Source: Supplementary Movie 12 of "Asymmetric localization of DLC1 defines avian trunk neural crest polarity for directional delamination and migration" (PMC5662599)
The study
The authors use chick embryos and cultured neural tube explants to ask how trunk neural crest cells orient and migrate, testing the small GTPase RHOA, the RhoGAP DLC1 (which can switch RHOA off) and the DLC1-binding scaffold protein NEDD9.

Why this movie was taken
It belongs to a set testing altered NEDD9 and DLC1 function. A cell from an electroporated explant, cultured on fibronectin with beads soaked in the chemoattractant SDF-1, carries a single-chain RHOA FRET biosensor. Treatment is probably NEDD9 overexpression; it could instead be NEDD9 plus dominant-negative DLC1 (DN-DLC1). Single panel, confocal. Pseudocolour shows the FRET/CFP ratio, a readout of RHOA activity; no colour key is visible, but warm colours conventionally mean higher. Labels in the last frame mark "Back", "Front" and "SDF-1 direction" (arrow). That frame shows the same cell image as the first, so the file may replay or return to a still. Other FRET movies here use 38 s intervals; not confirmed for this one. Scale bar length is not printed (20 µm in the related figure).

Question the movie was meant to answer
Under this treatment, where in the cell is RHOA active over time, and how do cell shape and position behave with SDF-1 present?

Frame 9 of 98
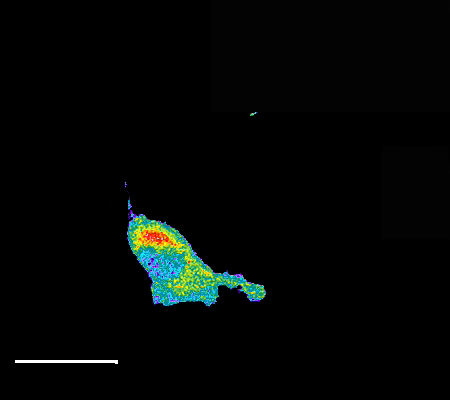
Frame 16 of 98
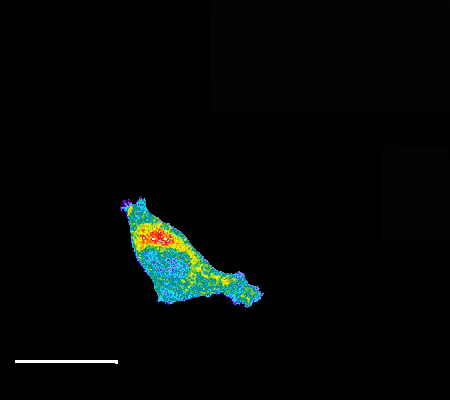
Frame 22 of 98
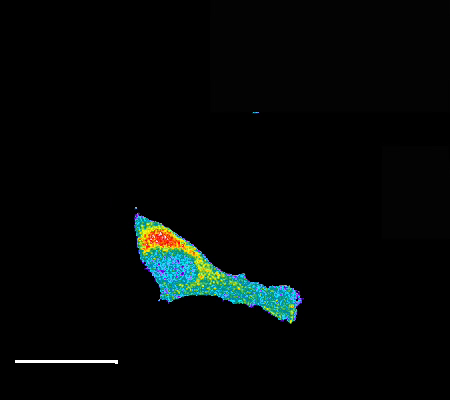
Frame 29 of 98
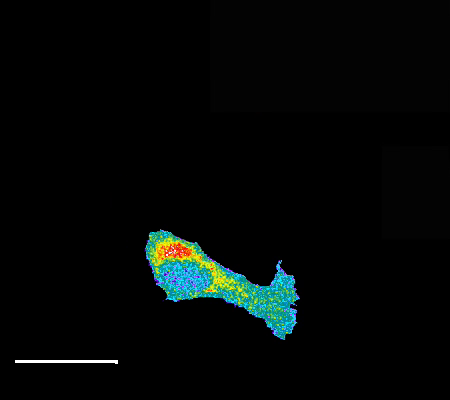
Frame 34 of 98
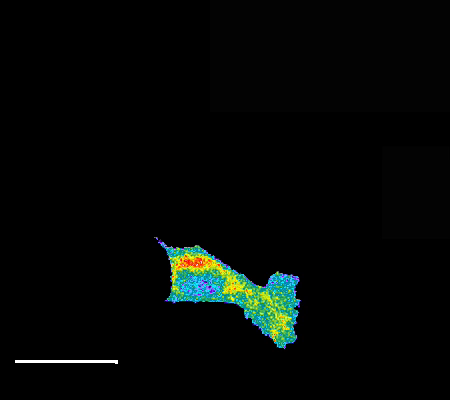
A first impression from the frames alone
RHOA activity rises at protrusion tips when they stop advancing, at front and rear alike. Seen: five local rises each fall at or near a stall. The side-process tip is raised in frames 6-8 while it swells but makes almost no net advance until after frame 16. The rear fringe has a tip hotspot in frame 13, just before it shrinks. The front's far edge shows patches in frames 21-22, and its forward reach is nearly constant from 22 to 29. The front's ratio rises from about frame 32 as the horn stops. The rear lobe's tip rises in frame 38, after it reached full length by frame 37. Established: in PDGF-stimulated fibroblasts RHOA activity returns to the edge when protrusion stalls. Inference: a brief, end-independent RHOA pulse could be an arrest or edge-reinforcement step, laid over the slower front-back pattern. It could equally respond to tension once extension stops. The patches are small, and thin tips give noisy ratios.

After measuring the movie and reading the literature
RHOA tip flares show no clear stall link
In this embryonic cell a signalling readout does flare at the tips of some extensions, but in this and five sister movies we found no sign that the flares go with the moment an extension stops, although our test could have missed small or rare ones.

The cell is a chick trunk neural crest cell overexpressing NEDD9, filmed every 38 s; only frames 2-39 are unique. The reader proposed that RHOA activity pulses at protrusion tips when they stop, at both ends.

The limit comes first. My main stall-versus-advance contrast did not respond selectively to an injected stall signal, and the lag test responded only modestly. The analysis can fail to support a stall link; it cannot rule out small or rare pulses. There are no raw channels, no dead sensor and one cell per movie.

Two of the five rises are clear. The side process climbs from 1.20 to 1.44 between frames 4 and 8, above the shaft behind it, and returns to 1.24 by frame 12; the rear lobe jumps from 1.13 to 1.30 in frame 38 and drops again. The frame 13 fringe is a wobble, the frame 21 patch occurs while the front advances, and the late front rise is partly a whole-cell drift.

Four of the five fall near a stall, but tips are stalled much of the time: 13 of 21 peaks follow a small step, against about 11.5 expected by chance. Edges that had just advanced read no higher if they then stopped than if they continued, in 0 of 6 movies beyond error. Movie 11 has an event each way: one process brightens during its fastest advance, and later brightens on a plateau. Two results lean towards the reader: older edge in Movie 11 and static edge in Movie 7 read higher than advancing edge.

A simpler pattern recurs. Newest edge reads lower than edge three or four frames old beyond error in 4 of 6 movies, not in Movies 10 and 11. Ratio tends to rise after advance in all six. This could be real suppression of RHOA in fresh protrusion or a low reading from thin membrane; at the rear the ratio follows local width, at the front it does not.

The source paper already reports fluctuating front RHOA, marks flares in Fig. 1e and Movie 1, and shows this cell in Fig. 6c. Low RHOA in protrusion and its return on stalling is published in fibroblasts (PMC4766498), as is a peak 20-30 s after maximal protrusion speed in fibrosarcoma cells (PMC8942371).

My reading, about 65%: ordinary front fluctuation plus recovery of young edge, with the side-process flare unexplained. The cause of every rise is untested.

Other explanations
1. Arrest-linked, end-independent RHOA pulse (first reader): about 12%. For: A and E follow the fastest extension by 1-4 frames; Movie 11 f35-40 rises on a plateau; mean change per step in the main movie is slightly higher in stalls than advances (front +0.004 vs -0.008, rear -0.007 vs -0.023, no errors computed). Against: 13 of 21 peaks is near chance; C is during advance; f22-28 plateau drifts down; in Movie 11 f2-6 the ratio rises from -0.29 to +0.06 while advancing 8-13 px/frame, and already dims at f7 while advancing 10 px. So Movie 11 has one event each way.
2. Thin-edge ratio artefact (low photons, background subtraction, sequential channels): about 40% as a contributor, overlapping with the best explanation. For: rear tip ratio follows local width (rho 0.76); one-frame jump in E. Against: front tip does not (rho 0.19, p=0.25), nor pixel noise (rho 0.24, p=0.14); tip A falls without thinning. Needs raw channels.
3. RHOA tied to retraction: about 10%. For: mean change is positive in retracting steps in the main movie (+0.017 front, +0.018 rear), Movie 1 front (+0.019) and Movie 11 rear (+0.031). Against: Movie 11 lower process -0.031; only two front retraction steps in the main movie; rear zone (1.47 at f31) partly takes in cell body; edges about to retract are not higher in the main movie.

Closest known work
Nearest, opened: PMC4766498 (passages): REF52 fibroblasts; PDGF protrusion switches RHOA off, it reappears at the edge during stalling and stays on in retraction. Same: low in protrusion, return afterwards. Differs: stimulated whole edge, sustained not brief; with Y-27632 RHOA stays on throughout. Left as new: only the cell type, since a dependence on stalling was not found and its absence was not securely shown.
PMC8942371 (opened, passages): HT1080; RHOA peaks 20-30 s after maximal protrusion velocity. Same: rise as the edge slows. Differs: thousands of windows; that lag is shorter than one 38 s frame here.
PMC10724141 (opened, passages): A431 cells; Rac in protrusion then Rho in retraction.
PMC5662599 (source, opened, passages): fluctuating front RHOA, no edge-speed alignment.
PMC3818223 and PMC7380942: abstracts only; RHOA/RHOC at protruding and retracting edges, and RHOA/Rac1 waves.

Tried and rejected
Contour-state comparison (failed its positive control), lagged correlation with edge speed (modest response to injection), age-matched comparison (no positive control), noise and width proxies, tip traces in the main movie and Movies 1 and 11. Replayed frames excluded. An earlier wording, that no movie shows higher ratio at still edges, was too broad and is narrowed to edges that had just advanced. Cannot be run: raw CFP/FRET intensity, binding-dead sensor, perturbation, more than one cell per treatment. Thin processes drop in and out of the mask (e.g. Movie 11 f20-23), so single-step velocities there are unreliable.

